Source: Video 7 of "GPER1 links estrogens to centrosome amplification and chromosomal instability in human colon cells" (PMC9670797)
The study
The authors treat human colon cell lines with low doses of estrogenic substances (17β-estradiol, bisphenol A, diethylstilbestrol) and test for effects on centrosomes, cell division and chromosome number, and whether the estrogen receptor GPER1 is involved.

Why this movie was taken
It is one of a set of live recordings comparing mitosis in HCT116 colorectal cancer cells given solvent (DMSO), an estrogenic substance or nocodazole. This one is bisphenol A (BPA), 10 nM, given for about 40-45 h before imaging and kept on during it. Cells grow asynchronously and were transfected with GFP-tagged histone H2B (green), which marks chromosomes; spindle and centrosomes are not labelled. Single panel, widefield fluorescence, ×40 objective. Images were taken every 2 min for 8 h (the methods say 10 h); the file has 27 frames, so it is an excerpt. No clock is printed; that each frame is a 2 min step is likely but not stated. Scale bar 5 µm. More than one nucleus is in view; the paper does not mark which cell is meant.

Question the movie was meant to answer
How do the chromosomes of a BPA-treated cell behave during mitosis, and does this differ from a solvent-treated cell?

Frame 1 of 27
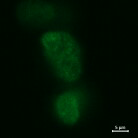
These HCT116 cells carry their genome wrapped on histones, and H2B-GFP built into the nucleosomes lets chromatin report its own packing. In a normal division, condensin compacts the chromosomes, the nuclear envelope breaks down, and microtubules from two centrosomes capture the kinetochores and align the chromosomes on a plate. The spindle checkpoint holds anaphase until every kinetochore is attached, and then sister chromatids part to opposite poles. HCT116 is near-diploid and usually segregates accurately. Extra or premature microtubule-organizing sites could create transient multipolar spindles and wrong attachments, so the experiment asks whether about two days of 10 nM BPA leaves misaligned or lagging chromosomes. With spindle and centrosomes unlabelled, any such cause must be inferred from chromosome behaviour.

All three nuclei appear undivided and not yet in overt mitosis. The central nucleus, about 15 µm long, keeps a smooth, continuous outline, which suggests an intact envelope, and its chromatin is finely granular with darker patches that are probably nucleoli. No separate chromosomes are resolved. Its large size and texture would fit G2 or the approach to prophase, but one frame cannot settle that. The smaller neighbour has more even chromatin; the third is too faint and blurred to stage, being out of focus or expressing little H2B-GFP.

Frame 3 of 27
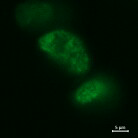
The two well-labelled nuclei are still in interphase or at most entering early prophase: both keep closed outlines, and neither shows separate chromosomes. In the central nucleus the H2B-GFP chromatin becomes coarser, with denser clumps around a large chromatin-poor area, probably a nucleolus, that widens over the three frames. Condensin-driven compaction at prophase onset could do this, but so could the nucleus turning or shifting in focus. The persisting dark area argues against late prophase, when nucleoli normally disassemble. The smaller neighbour also looks brighter and more granular, so a focus change may contribute to both.

Both nuclei turn, and the smaller one travels about 8 µm, roughly 7 µm of it relative to the central nucleus. At 2 min per frame that is about 2 µm/min, fast for a spread colon epithelial cell crawling on its own, so this cell is probably rounded or loosely attached and being swung or pushed by its surroundings. BPA's effect on division cannot be judged yet.

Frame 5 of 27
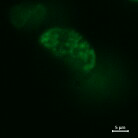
The central cell is probably entering prophase. Its H2B-GFP chromatin has gone from fine grain to thick clumps and short cords with dark gaps between them, and a cord about 5 µm long now runs along the nuclear edge. Condensin compaction along the inner nuclear envelope would produce this pattern, as in prophase of other human cells. The closed outline suggests the envelope still holds. The large chromatin-poor area, which had been widening, is now narrower and crossed by chromatin, so the nucleolus may be starting to disassemble. A different optical section through a turning nucleus could look similar, and no chromosome is resolved from end to end.

The smaller neighbour fades within one frame to a slanted edge against a haze, then to haze alone. That edge is not good evidence of a metaphase plate. The cell has more likely lifted out of focus, by rounding up or climbing, than lost its histones. No chromosome error can be scored yet.

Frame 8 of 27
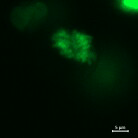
The central cell has gone from prophase into prometaphase, which confirms the earlier reading of condensation over a mere focus shift. Its chromatin first gathers into thick, bright blocks. The smooth nuclear outline then gives way to a ragged edge of short, rod-like chromosome arms, so the envelope has most likely broken down around frames 6-7, although no envelope marker shows this.

At frame 7 the chromosomes sit around a chromatin-poor centre with arms pointing outward. In other human cells such a ring forms around the young spindle, as microtubules occupy the middle and motors on chromosome arms push them outward. By frame 8 the chromosomes are drawn closer, spanning about a quarter less than the prophase nucleus, and the gap narrows to a cleft. Kinetochore capture and early congression would do this.

The two lobes are not anaphase: they are converging, and no plate came first. Arms protruding at the edge are normal at this stage, so they do not yet count as a BPA-linked misalignment.

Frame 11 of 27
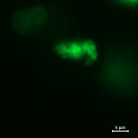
The central cell is congressing its chromosomes toward a metaphase plate, but one end of that plate stays bent. The two lobes remain apart at frame 9, then merge by frame 10 into one bar about 12 µm long. This supports a prometaphase ring closing and rules out anaphase. The chromosomes narrow from roughly 8 µm to 6 µm across the bar, while its length barely changes. Bi-oriented kinetochores pulled from opposite poles would do this, with the unlabelled spindle probably lying across the bar.

By frame 11 the end nearest the out-of-focus neighbour hooks sideways, with a fainter clump beside it. Those chromosomes may not yet be aligned, or an extra pole may be pulling on them, the kind of transient multipolarity this study looks for. A twisted or tilted plate would look similar, and late congression is also normal. The arm that sticks out at frame 9 comes from this same end and is only a faint smear there at frame 10, so the clump may be the same late chromosome, though the two cannot be linked for certain. Whether the hook straightens before anaphase is the test.

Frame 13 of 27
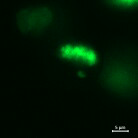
The central cell has built a compact metaphase plate but left some chromatin off it. The hook has largely straightened, and the plate has narrowed to about 4-5 µm at nearly the same length, so most kinetochores are probably bi-oriented. The persistent extra pole I suggested for that end is now less likely, though the plate stays slightly curved.

The faint clump beside the hook loses contact by frame 12 and moves about 2 µm per frame, away from the plate and inward toward the presumed spindle axis. It carries roughly 1-2% of the cell's in-focus H2B-GFP signal, about what one replicated chromosome of this near-diploid line should hold, although defocus makes that estimate rough. By frame 13 it lies roughly 5-6 µm from the plate's midline, where a pole would be expected. Microtubules from that pole probably hold one or both sister kinetochores (monotelic or syntelic attachment) and pull them in. An acentric fragment would more likely be pushed outward: arms cut from their kinetochores are ejected away from the pole in newt cells (PMC5372006).

This is a misalignment, not yet missegregation: the checkpoint could delay anaphase while Aurora B helps correct a wrong attachment. One cell cannot tie it to BPA.

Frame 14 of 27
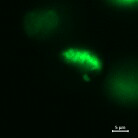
The central cell remains in metaphase with its off-plate chromatin uncorrected. The plate is still a single bar about 12 µm long, with no split into sister sets, which fits a spindle checkpoint held on by that clump, though one frame interval is too short to show a delay.

The clump's outward run has stopped: most of its displacement is shared with the plate and nearby nuclei, and relative to the plate it moves less than 1 µm, slightly inward. It probably sits near a pole, where microtubule pulling can be balanced by arm-directed motors. Its long axis now points more toward the plate, as it might if microtubules were beginning to draw it back, but tumbling would look the same.

The plate tilts and bows again toward the clump, with a fainter fringe on that side. The spindle is probably rocking, and tilt through the focal plane could by itself narrow the gap, so congression is not established. The renewed bend also leaves uneven pulling, perhaps from an extra pole, open.

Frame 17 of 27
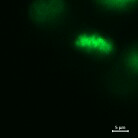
The central cell stays in metaphase, and its off-plate clump disappears within one frame. The clump was roughly 5 µm from the plate's midline at frame 14 and is not seen separately in frames 15-17. It may have congressed: about 3 µm of travel would merge it with the plate's near edge, and polar chromosomes in other human cells congress at around 1.5 µm/min (PMC5372006), so 2 min could be enough. CENP-E would help, whether by carrying the kinetochore along microtubules or, in a newer model, mainly by starting its biorientation (PMC12540835). The nearby end of the plate is broader at frame 15, and the plate stays as sharp as before, so no general focus loss hides the clump. But no intermediate position is caught, and the clump alone could have swung out of focus as the spindle rolled. A diffuse haze on that side of the plate could be the clump out of focus or the plate tilting.

The plate remains one bar about 11-12 µm long, with no sister sets parting, so cohesion still holds. About five frames as a plate, probably 10 min, is not clearly a delay. The bend eases and returns slightly, which favours spindle rocking over a stable extra pole. Anaphase will test whether the clump was rescued.

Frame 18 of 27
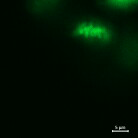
The central cell is still in metaphase: its chromosomes remain one bar about 11 µm long and 4-5 µm across, with no gap between sister sets, so cohesion apparently still holds. The checkpoint may still be restraining anaphase, but normal metaphase lasts this long too.

The plate shifts about 3 µm toward the upper neighbours. The two blurred nuclei flanking it shift the same way, so much of this is probably stage drift or movement of the whole cell group rather than the spindle migrating within the cell.

The plate's edges look more ragged, with short streaks across its width, as if chromosome arms lay along the spindle axis. Loosening before anaphase could look like this, but similar fine striping crosses the out-of-focus upper nucleus, so part of it comes from the imaging. The end that used to hook is fainter, probably tilted out of focus. The off-plate clump has not reappeared, so its rescue remains unproven.

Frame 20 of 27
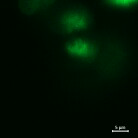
The central cell has entered anaphase: its single plate becomes a blocky mass roughly 9 µm across at frame 19, then two separate chromatin sets with centres about 8 µm apart at frame 20. The checkpoint has probably released APC/C, allowing separase to cut cohesin. A faint dark line across the frame 19 mass may be the first parting of sisters, although plate tilt could contribute.

The sets move apart across the former plate, confirming the presumed spindle axis and favouring a bipolar spindle over a lasting third pole. Kinetochore-microtubule shortening and spindle elongation probably both contribute, and the pace fits 2 min frames. Chromatin projecting from each set toward the midzone could be trailing arms, but no bridge or lagging chromosome is resolved between them. The upper set's dimness probably reflects defocus, not less DNA.

The off-plate clump does not reappear. It may have aligned, but a syntelic pair could also have joined one set unnoticed, so equal segregation is unproven.

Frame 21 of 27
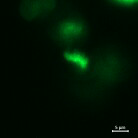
The central cell is moving into late anaphase: its sister sets draw further apart while each packs more tightly. Their centres are now about 9 µm apart, up from roughly 8 µm. Both sets and the neighbouring nuclei shift together, so only that extra 1 µm or so is segregation. The slower gain would fit a change from fast poleward pulling to spindle elongation, but a spindle tilted in depth would hide some of the movement.

The lower set is now a bright bar about 8 µm long and 3 µm thick. Refocusing explains much of this sharpening, though chromatin also compacts in late anaphase in other human cells. The bar bends with its hollow facing roughly away from its sister, as when kinetochores converge on one pole.

A faint haze links that bar's end to the blurred upper set. It could be trailing arms, a thin bridge or out-of-focus light; no discrete laggard is resolved. The off-plate clump is still not visible, so its fate remains unknown.

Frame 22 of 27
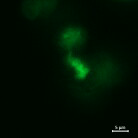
The central cell's sister sets are probably still joined by chromatin late in anaphase. A thin H2B-GFP strand 2-3 µm long now rises from the near end of the lower set to the edge of its blurred sister. It lies where frame 21 showed only haze, which makes real chromatin more likely than stray light. A bridge from tangled or fused sister DNA would look like this, as would a long trailing arm or a chromosome stretched by merotelic attachment; the defocused sister hides where it ends.

The centres stay about 9 µm apart, so segregation gained nothing measurable. The lower set instead swings by about 25°, bringing its strand-bearing end closer to the sister while the far end moves slightly away. A tether holding one end could cause this, but so could the spindle turning or tilting. Both sets also shift about 2.5 µm, more than the neighbours, so drift alone does not explain it.

This is the best candidate segregation error so far, but one cell cannot link it to BPA.

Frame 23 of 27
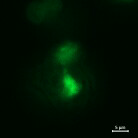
The central cell's sister sets are still probably tethered, which strengthens the bridge reading. The H2B-GFP strand persists at about 2 µm in the same place, although both sets have travelled roughly 5 µm. The lower set now tapers into it like a teardrop, and its blurred sister narrows toward the same spot. Tangled DNA, or a chromosome attached to both poles, would draw chromatin to a point this way. A dim gap before the sister still leaves a long trailing arm possible.

The centres stay about 9.4 µm apart, the same as in the last frame, so elongation has slowed, ended or is hidden by tilt. The lower set has turned about 15° further, lying closer to the line between the sisters, whereas a freely segregating set usually lies across it. Its broader base could be early telophase decondensation or a new focal view.

The upper neighbour moves differently and the flanking one blurs away, so the pair probably moved or rolled itself, perhaps as cytokinesis reshaped the cell; no furrow can be seen with this label.

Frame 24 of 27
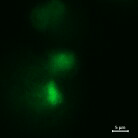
The central cell's sister sets now turn in the same direction, and the thin chromatin link between them can no longer be seen. The line joining the sets swings by roughly 25°, the lower set's long axis turns by about 15° the same way, and the blurred sister appears to follow. Separate daughters drifting freely would be less likely to do this, so the sets are probably still coupled, either by midzone microtubules inside one dividing cell or by chromatin. The unequal angles mean they do not turn as a rigid unit. Their centres move from about 9.4 to 10 µm apart. That small gain could be slow late-anaphase elongation or a slack tether giving way, though a change of tilt would look the same.

The lower set still tapers toward its sister, but its tip now ends bluntly, with a nearly dark gap of about 2 µm before the sister's haze. A bridge could have snapped or been resolved by topoisomerase II, a trailing arm could have been reeled in, or the strand could have rotated out of focus. This weakens the bridge reading without excluding it. Neither set yet shows clear decondensation.

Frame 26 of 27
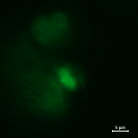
The sister sets now lie at clearly different depths, so the dividing cell or its spindle has probably tilted or rolled. The lower set drops from a sharp bar to, at most, part of the broad haze by frame 25, while the formerly blurred sister comes into focus by frame 26. The continuous path of that sister, about 3 µm per frame and partly shared with the upper neighbours, makes it a more likely identity than the lower set jumping nearly 9 µm.

This sister is a compact bar about 7.5 by 3.5-4 µm, close to the lower set's size at frame 21. That supports defocus as the cause of its earlier dimness and argues against grossly unequal segregation, but gain or loss of one chromosome would not show. Its chromatin has not visibly decondensed, so late anaphase or early telophase fits.

No tapered tip, strand or separate clump is resolved on this set, which weakens the bridge reading further. With its partner out of focus, a thin bridge or lost chromosome could still be missed.

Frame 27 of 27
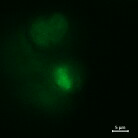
The visible sister set stays condensed, so the excerpt ends in late anaphase or early telophase, before a daughter nucleus re-forms. It remains a bar about 7 by 4 µm, turns roughly 15° and shifts about 1 µm, partly with the upper neighbours. No strand or separate clump is resolved beside it. The haze that may contain its partner fades further, probably by defocus, so neither a thin bridge nor equal segregation can be checked.

Across the movie, this BPA-treated cell loses its envelope around frames 6-7, holds a clump off its plate, and separates two chromatin sets at frames 19-20. At 2 min per frame that is about 26 min, within the usual range for HCT116, where other work timed rounding to anaphase at 23 ± 6 min (PMC2719800), so no checkpoint delay is shown. The misalignment is the best-supported irregularity; its rescue and the later strand remain uncertain. Transient extra poles could have misattached that chromatin, but so could ordinary attachment errors. Linking it to BPA requires solvent controls and many cells.

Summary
Dividing HCT116 cells compact their chromosomes, attach them to a spindle and hold anaphase until the checkpoint sees every kinetochore attached. Times assume 2 min per frame. H2B-GFP shows the central cell condensing its chromatin by about 8 min (frame 5). Its smooth nuclear outline is lost at 10-12 min (frames 6-7), probably as the envelope breaks down. A chromosome ring closes into a bar by 18 min, with one end hooked at 20 min (frame 11), and the plate is compact by 24 min. A small clump, with roughly the chromatin of one replicated chromosome, lies off the plate at 22-26 min (frames 12-14), then is no longer seen from 28 min. The plate stays single until 34 min (frame 18), and two sets separate at 36-38 min (frames 19-20). A thin chromatin strand rises from one set toward its sister at 42-44 min (frames 22-23). By 50-52 min (frames 26-27) one compact set is in focus and its partner is not, so the excerpt ends before nuclei re-form.

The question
The movie answers this partly. The BPA-treated cell builds a plate and separates two chromatin sets about 26 min after probable envelope breakdown, so it shows no arrest: published HCT116 divisions take 23 ± 6 min from rounding to anaphase (PMC2719800). Along the way it bends its plate (frame 11) and leaves a clump unaligned (frames 12-14), the clearest irregularity. A strand between the sets (frames 22-23) may be an anaphase bridge, but a trailing arm remains possible, and defocus hides the outcome. Final missegregation is not shown. The study's solvent example (Video 1) takes about 20 min over the same steps, shows no separate clump beside its plate, and parts its sets across a clear midzone. The unaligned clump is therefore a difference between two example cells, not a measured effect of BPA. Centrosomes and spindle poles are unlabelled, so the cause is unknown.

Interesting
1. The off-plate clump disappears between frames 14 and 15, about 5 µm from the plate's midline, and anaphase begins about 10 min later. The checkpoint may have waited for congression, which at a typical 1.5 µm/min (PMC5372006) could reach the plate's edge in one frame, or the chromatin may have stayed at a pole with its checkpoint signal silenced. I am confident it was off the plate, but not of its fate. Z-stacks with labelled kinetochores, Mad2 and centrosomes would decide.

2. The lower set tapers into the strand, and both sets turn the same way at frame 24, when the strand is gone and they lie slightly further apart. Tangled DNA or a merotelic chromosome could tether them, though the midzone could also couple their rotation. Confidence in a bridge is low to moderate. Live kinetochore labelling, plus PICH and BLM staining of fixed anaphases, could separate these causes.

3. The upper neighbour's chromatin looks two-lobed in most frames from 6 onward, most clearly at 25-27. It could be a lobed nucleus, a binucleate cell from an earlier failed division, or two overlapping nuclei. Confidence in the shape is moderate, in its cause low. Membrane and lamin labels, with DNA content and solvent controls, would test this.

